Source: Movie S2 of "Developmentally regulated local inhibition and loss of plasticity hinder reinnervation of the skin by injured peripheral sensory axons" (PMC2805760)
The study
The authors use a femtosecond laser to cut the peripheral axon branches of trigeminal sensory neurons in live zebrafish embryos and larvae. These branches end between the two cell layers of the skin of the head. Cuts are made at different developmental stages, and the axons are then filmed.

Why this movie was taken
It belongs to a set comparing axons cut at 30, 54 or 78 hours post-fertilization (hpf). This one is most likely the 30 hpf cut, when trigeminal axons are still arborizing; the supplied caption gives only the file number, so the stage is not certain. Trigeminal neurons express GFP from a sensory-neuron reporter (shown in white). Frames are projections of confocal image stacks. The yellow arrow in the first frame presumably marks the cut site. Axons in this experiment were imaged for about 12 h after cutting; no clock or scale bar is visible in the frames supplied, and the frame interval is not given.

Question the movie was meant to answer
What happens to the cut branches, the remaining axon and the skin area they occupied after the laser cut?

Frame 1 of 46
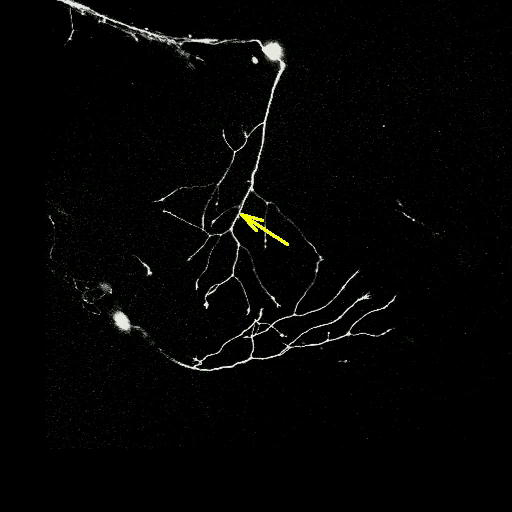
Trigeminal sensory neurons are spreading their touch-sensing endings through the head skin. Each cell body normally sends a central axon to the hindbrain and a peripheral axon that branches between the two epidermal layers, where free endings detect touch and damaging stimuli. The sensory-neuron GFP reporter fills two prominent cells here. From the upper one, a thick process leaves the peripheral field, probably the central axon, while a peripheral trunk gives rise to a branching arbor. The second neuron's branches occupy the adjacent skin.

The arbors still look immature: many branches end freely, and one of the second neuron's tips splays like a growth cone, consistent with a stage of active arborization. A thin branch of the upper neuron reaches a branch of its neighbour, though a projection cannot prove contact. In earlier zebrafish work, mutual repulsion between trigeminal arbors helped divide up the skin.

The marked site lies on the upper neuron's trunk, below some side branches. A cut there would isolate the distal tree from its cell body yet spare those proximal branches, testing whether the severed part degenerates, and whether the parent axon or the neighbour reclaims its territory. The trunk appears continuous, with no visible fragmentation, so this is probably before the cut.

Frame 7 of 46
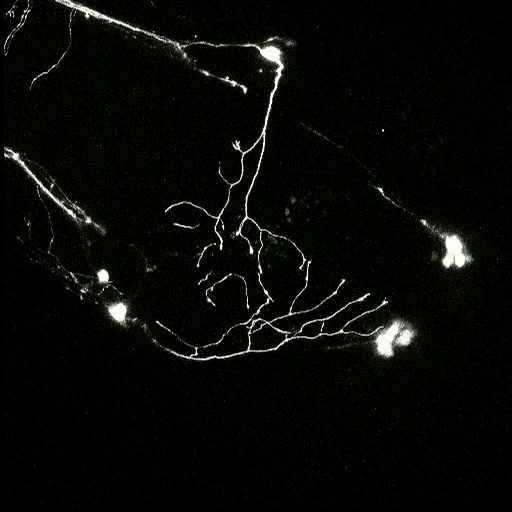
The upper neuron's trunk has been severed, and its detached distal tree is degenerating: the parent trunk ends near the marked site, and beyond it only disconnected pieces, including one arched segment, remain of a once continuous tree. This fits Wallerian degeneration, in which loss of supply from the cell body triggers self-destruction of the axon. In later zebrafish work, larval epidermal cells engulfed such debris (PMC8200473), but they are unlabelled here.

The parent axon stays intact and is already growing: a short process now hooks from the stump. Earlier work reported that trigeminal axons regenerate only after debris is cleared (PMC3780720), so this hook may be ongoing arborization rather than a response to the cut. The short spared side branch next to the stump has lengthened only a little. What looks like its continuation is separated from it by a small gap and matches the position and swollen end of a severed terminal, so it is probably another surviving piece of the detached tree. The other proximal branch, which ran down to the severed tree, now ends freely and has not yet advanced.

The neighbour has lengthened a branch on its cell-body side, and another of its tips has reached the end of that surviving piece. The thin link between the arbors shows a gap at its bend, so it was probably two opposing tips meeting, consistent with mutual repulsion. The bright clusters probably came into view through a shift in field or depth.

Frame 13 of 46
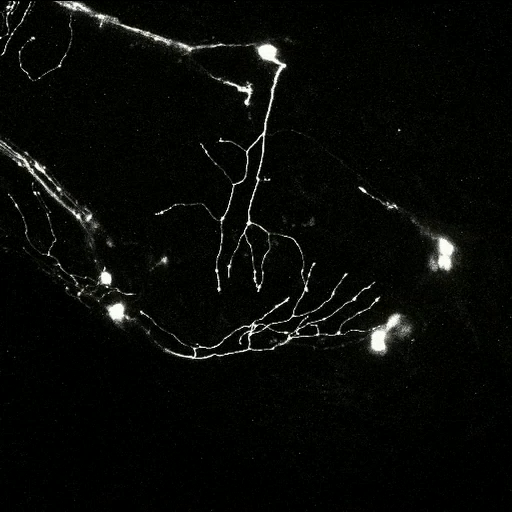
The detached tree has now fragmented and been cleared, leaving its skin open to new endings. The arched segment and its neighbouring pieces survive briefly, then bead and disappear within a few frames. That sequence of delay, abrupt breakup and rapid clearance fits Wallerian degeneration followed by uptake of debris, though the engulfing cells are unlabelled.

The piece lying between the spared side branch and the neighbour's tip breaks into specks at the same moment as the arched segment, while the spared branch above it stays whole. That shared timing shows it was part of the severed tree, not a branch withdrawing from its rival. The neighbour's tip that had met it then extends along the margin of the vacated skin and pauses.

The parent axon is reinvading. The stump, its hooked process, the spared side branch and the proximal branch on the far side of the trunk all advance, the last more than doubling in length. The stump already moves while specks remain. The spared branch facing the neighbour extends modestly until it meets the neighbour's shaft and stalls, consistent with contact inhibition; it lies above the cut and already reached this border before injury. Two tips, the hook's and the spared side branch's, come together.

A new bud on the intact trunk and growth of axons outside the wound suggest that arborization is still active, so injury alone probably does not drive this regrowth.

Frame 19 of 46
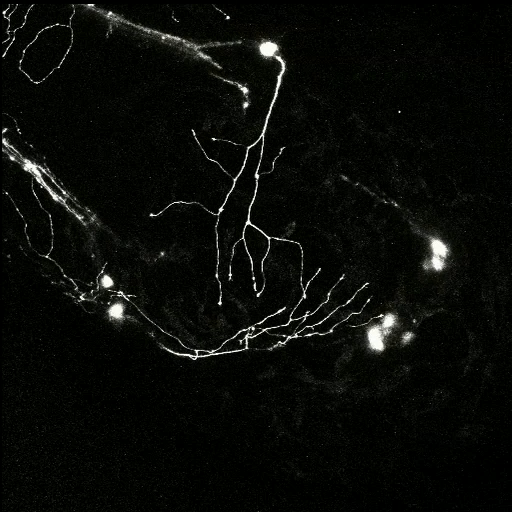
Growth from the stump has slowed, while branches spared by the cut continue to advance. The long spared branch facing the neighbour stays pinned where it meets the neighbour's shaft, and the neighbour's tips facing it hardly advance. This lasting standoff supports contact-dependent inhibition better than a brief pause would, though the repulsive signal itself is unseen. The stump's two branches gain little ground, and one of them converges with the spared side branch beside it without fusing.

Meanwhile the parent neuron steadily extends a tiny side bud on its intact trunk into a curved branch, probably exploring skin free of labelled rivals. The long proximal branch on the other side of the trunk also lengthens, and its tip is moving down into skin the severed tree once occupied. Reinnervation therefore comes partly from branches that were never cut. The neighbour lengthens a branch back toward the cell bodies, away from the parent arbor.

Far from the wound, another axon curls around until its tip reaches what appears to be its own shaft. Growth there again points to ongoing developmental arborization, so local contacts, as much as injury, probably decide which branches advance.

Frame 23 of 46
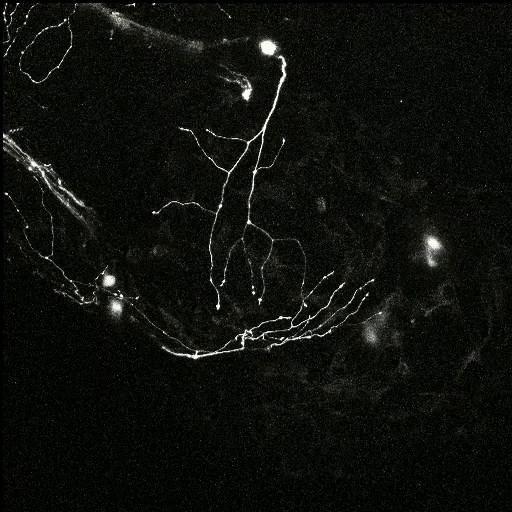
The parent neuron is now mostly repositioning its tips, and encounters between its own branches seem to guide them. The stump's hooked branch and the spared side branch next to it bring their tips together, then separate and end apart, while the stump's other branch leans close to the long proximal branch without joining it. Nearer the cell body, one branch tip turns away from its sister and lengthens slightly. Brief contact followed by divergence fits self-avoidance, although chance wandering of the tips remains possible.

The standoff with the neighbour holds: the long spared branch stays at the neighbour's shaft, and the neighbour's tips gain only a little. One neighbour branch bends until it meets a branch of its own arbor, so contact does not always produce visible withdrawal, at least not promptly.

Stump and spared tips now reach into the lower part of the severed tree's territory, and the long proximal branch gets about as close to the neighbour as the lost endings did. The flank of that territory on the cell-body side of the long proximal branch remains nearly bare. Several lower branches look fainter but stay continuous enough that a change of depth is likelier than renewed degeneration.

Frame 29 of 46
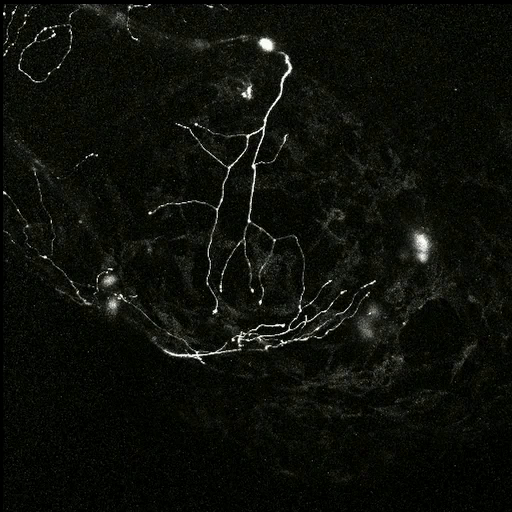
The branches occupying the severed tree's skin are now largely holding position. The long spared branch stays at the neighbour's shaft, while the stump's branches and the long proximal branch gain only slightly. The lower branches again look bright and unbroken, supporting a depth effect behind their earlier fading.

Tips keep growing mainly in spared skin, where they meet other branches of their own cell. Nearer the cell body, the parent's upper side branch lengthens until its tip lies beside its sister, weakening my reading that it was steering away. Far from the wound, the looping axon turns inward and coils inside its own loop, as if its shaft were a barrier it follows rather than crosses. That fits self-avoidance, though a projection cannot show contact.

The neighbour's outermost thin branch fades from view, through retraction or a depth shift, while its other tips barely advance. Contact with a labelled rival cannot be the whole brake: several of the parent's tips stop short of one, although they lie close to where the lost endings stopped. Unlabelled axons, cues from the skin or reduced growth capacity could contribute.

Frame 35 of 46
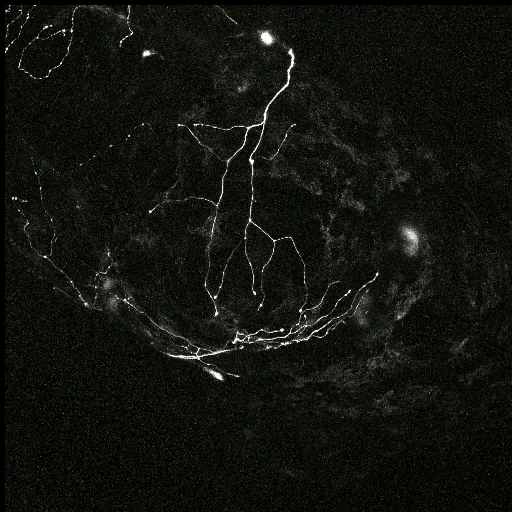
The cut neuron's growth into the vacated skin has nearly stopped, while axons in other parts of the skin keep advancing. The long spared branch still ends at the neighbour's shaft, and the two middle tips, one from the stump and one from the spared side branch, barely move. They rest well inside the old territory, close to where the lost endings had stopped, so the pause may mark a filled territory as much as a failure to grow.

The stump branch that had only leaned toward the long proximal branch now ends on it, and stays there for several frames. If this is real contact rather than overlap in the projection, self-contact here halts growth without prompt withdrawal, so my self-avoidance reading needs softening: arrest fits better than repulsion.

A thin, beaded axon from farther away grows steadily toward the parent's side branches, crossing skin with no labelled endings. The parent's trunk side branch also lengthens slightly, and the neighbour extends a branch outward near its main trunk. Growth capacity therefore persists nearby, making a general developmental shutdown unlikely. The bright body appearing beside the neighbour's new branch is unidentified.

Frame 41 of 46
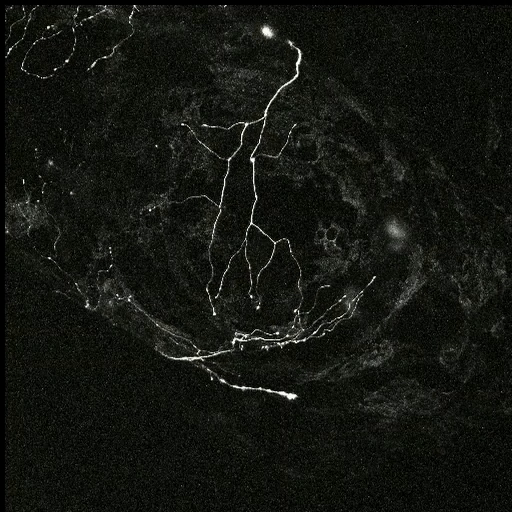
A vigorous new axon is now crossing skin on the far side of the neighbour, while the cut neuron's arbor stays almost still. The bright body beside the neighbour's new branch was probably this axon's growth cone. It holds briefly, then advances steadily with a thick shaft trailing back toward the neighbour's trunk. The axon could be a new neighbour branch or another neuron's axon running alongside the trunk; the projection cannot tell. Its growth away from the injured arbor shows that this skin still supports rapid extension.

The long spared branch still ends at the neighbour, and the stump's branches barely move. The stump tip that ended on the long proximal branch now lies just beside it, so that contact was loose or only apparent. One of the parent's paired upper tips shortens slightly, leaving its sister behind.

Far from the wound, an axon beside the looping one lengthens, but the beaded axon approaching the parent breaks into faint specks, through pruning or a depth shift. The quiet is therefore local to the parent arbor and its border with the neighbour, whether from restraint or because that territory is already occupied.

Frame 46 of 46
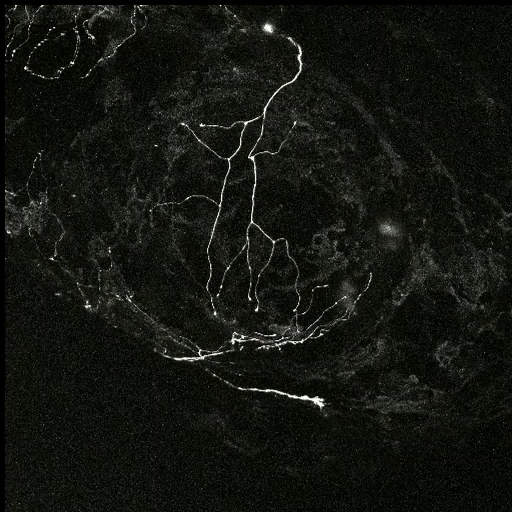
The cut neuron's arbor has settled into a nearly fixed shape, while the axon beyond the neighbour is still exploring. Its growth cone advances a modest further distance, alternately narrowing and splaying into short protrusions, as expected of an actin-driven tip sampling its substrate. The tip stays thick and bright, but the shaft fades near the neighbour's trunk, so its parent cell remains unresolved.

The stump's branches stay unbroken with their tips nearly fixed, and the long spared branch still ends at the neighbour. This suggests stable endings rather than a second wave of degeneration. Far from the wound, the axon beside the looping one lengthens slightly. A thin beaded axon also becomes visible at the far edge of the skin, on the side of the parent's side branches; it may be growth or a return into focus.

In this movie the severed tree is lost, and both the stump and branches spared above the cut grow into its skin, mostly early on. They reach about as far toward the neighbour as the lost endings did, but with fewer branches and a poorly covered flank. Other axons keep growing, so a general halt is unlikely; a territory filled to its border, local inhibition or a limit within the injured neuron could each explain the late quiet.

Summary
Trigeminal neurons tile the head skin with free sensory endings, and each peripheral branch depends on its cell body. No clock is visible, so times are frame numbers; the first six frames repeat one image from before the cut, and filming resumes at frame 7.

At frame 1 the parent arbor appears intact. By frame 7 its distal tree is cut off and fragmenting. The last large pieces, including one that lay against a neighbour's tip, bead together between frames 8 and 9, and by frame 13 they are gone, consistent with Wallerian degeneration and clearance by unlabelled cells. The proximal axon survives. Between frames 7 and 23, two stump branches, a short spared side branch and a long proximal branch extend into the vacated skin, then gain only slowly through frame 46. The neighbour mostly keeps to its side, while other axons, including a thick late one, keep growing.

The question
The movie answers this partly. The cut branches degenerate and disappear (frames 7 to 13). The remaining axon does not die back; it sprouts early and stays continuous (frames 7 to 46). With skin movement roughly corrected, the new tips reach about as far toward the neighbour as the lost ones. About half of the former area lies near a parent branch by frame 13 and roughly 70% by frame 46, against about 90% before the cut. The flank on the cell-body side of the long proximal branch stays mostly bare. Much of this cover comes from branches above the cut that were never severed. The neighbour does not take over the area.

This fits skin that still permits reinnervation at an early stage. Published work found that trigeminal axons cut after arborization is complete, at about 36 hpf, avoid their former territory (PMC3101194). In a companion movie (file 04, stage not verified), the stump resprouts into a coil and a new side arbor and leaves the old territory almost empty. The stage here is still uncertain, there is no uncut control, and regeneration cannot be separated from normal growth.

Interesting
1. The branch that stands at the neighbour's shaft from frame 11 to frame 46 was not regenerated: it leaves the trunk above the cut and already reached the neighbour at frame 1. The border therefore predates the injury and outlasts it. Contact repulsion could maintain it, but other tips stop without labelled contact. Confidence: high on the branch's origin, low on cause. Test: ablate the neighbour and see whether the branch advances.

2. The long proximal branch ran down to the severed tree before the cut and about triples in length after the tree is gone (frames 7 to 46). Loss of its sister branches may have released it from self-avoidance, or it may simply have kept arborizing. Confidence: moderate on the growth, low on cause. Test: compare the same branch in uncut siblings, or delay fragmentation of the severed tree and see whether the branch waits.

3. The parent trunk seems to lengthen between fixed landmarks, from cell body to first branch and from there to the lower fork (frames 1, 13, 46). Skin or head growth may stretch the axon, which adds length along its shaft. Confidence: low to moderate, since the distance from that fork to the neighbour shrinks by about a quarter between frames 1 and 13, so a tilt in the projection is likely to contribute. Test: trace it in three dimensions with labelled skin cells and photobleached shaft marks.

4. The late axon beyond the neighbour (frames 35 to 46) carries a thick, splayed growth cone unlike the parent's fine tips. It may be a different neuron or a first-time pioneer. Confidence: low on identity. Test: single-cell labelling and tracing to its cell body.

